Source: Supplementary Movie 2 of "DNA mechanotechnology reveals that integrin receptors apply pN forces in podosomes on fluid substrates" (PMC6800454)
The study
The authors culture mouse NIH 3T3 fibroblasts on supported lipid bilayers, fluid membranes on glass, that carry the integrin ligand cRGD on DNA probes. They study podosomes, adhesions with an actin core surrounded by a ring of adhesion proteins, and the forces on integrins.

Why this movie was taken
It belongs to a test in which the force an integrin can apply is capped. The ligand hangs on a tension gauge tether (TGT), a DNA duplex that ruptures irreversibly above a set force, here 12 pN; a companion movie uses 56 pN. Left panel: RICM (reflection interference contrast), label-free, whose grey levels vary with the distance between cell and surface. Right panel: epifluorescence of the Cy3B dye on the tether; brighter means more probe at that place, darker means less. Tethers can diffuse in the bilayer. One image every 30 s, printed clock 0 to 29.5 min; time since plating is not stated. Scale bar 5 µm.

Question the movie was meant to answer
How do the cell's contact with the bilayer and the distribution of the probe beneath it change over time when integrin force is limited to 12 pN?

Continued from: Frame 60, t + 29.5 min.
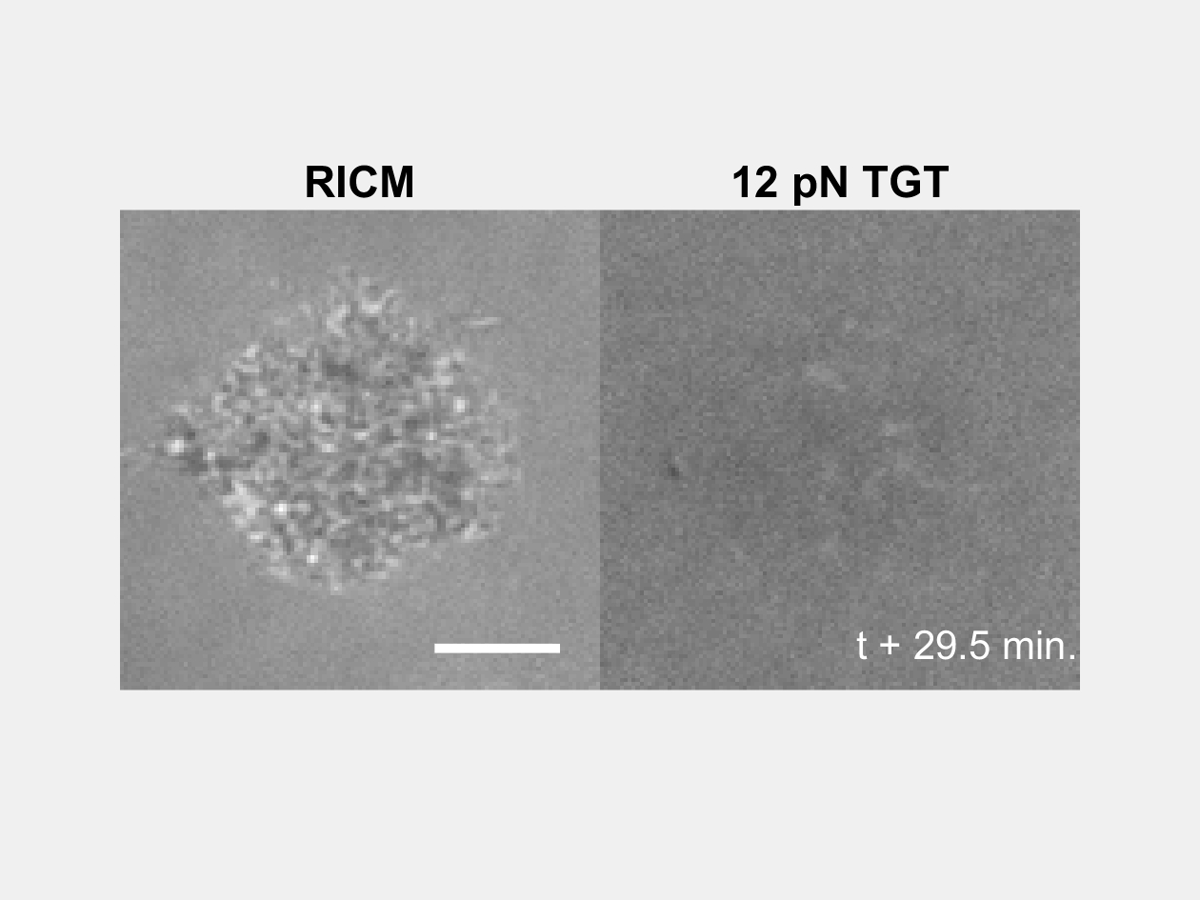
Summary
The fibroblast's integrins bind cRGD on mobile DNA tethers, gather them by diffusion and capture, and pin the ventral membrane locally. The fluid bilayer gives little lateral resistance, and each bond can carry no more than about 12 pN before its duplex ruptures. At 0 min the cell had a loose, undulating footprint about 15 µm across and two faint ligand clusters. These clusters lasted beneath closer contacts, and others formed later, including one under the side lobe; they changed shape without enlarging steadily. Three compact probe-poor spots, each about 0.5–0.8 µm, then opened beneath close contact: near the middle at 4.5 min for about a minute; at the cluster opposite the lobe from 16–16.5 min until about 23 min, when it refilled; and at the lobe's cluster from 24 min to the end. They are probably small podosome cores, which the authors describe on 12 pN tethers as small and short-lived. Meanwhile thin processes turned over, and the footprint grew only about 10–15%.

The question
The movie answers the descriptive question for this one cell. With integrin force limited to 12 pN, contact stayed patchy and fluctuating, with a few lasting closer areas (compare 0, 14.5 and 29.5 min). Probe gathered in a few small clusters (8 and 14.5 min) and was cleared from a single small spot at a time (4.5, 17.5 and 29.5 min), by at most about 30%. In the 56 pN companion movie, probe-poor spots are present throughout, multiply beneath large dark contacts, reach about 70% depletion and cover over ten times the area, while the footprint roughly doubles. That contrast fits a need for more than 12 pN to enlarge and stabilise podosomes, though it is one cell each, and time since plating is unknown. A complete bright ring is missing in both movies, so its absence does not rule out podosomes. Faint, broad shading beneath the cell did not change over time and cannot be separated from uneven illumination. The frames do not show the actin core or the force on any integrin.

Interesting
1. Probe-poor spots probably mark an actin core excluding probe rather than ruptured tethers. On other RGD bilayers the podosome core depletes RGD while the bilayer stays intact (PMC7070051), and if rupture were the main cause the stronger 56 pN tethers should show less depletion, not more. I am fairly confident, but rupture may still limit core growth. Imaging labelled actin, with dye on either strand of the tether, would separate exclusion from rupture.

2. Close contact and ligand capture were coupled in one direction: the two long-lived clusters lay under some of the darkest contacts almost throughout, but other dark RICM patches had no ligand spot, and the contact opposite the lobe broadened after its gap had refilled. Glycocalyx thickness or integrin activation may therefore limit binding. I am moderately confident; RICM contrast is not a simple distance scale. Calibrated height imaging with glycocalyx removal or Mn²⁺ activation could test this.

3. Long, thin processes came and went without visible ligand capture. Their integrins may be too few, inactive or too briefly in contact. I am moderately confident, because weak capture could be missed. Faster TIRF imaging of labelled integrin and membrane would test it.

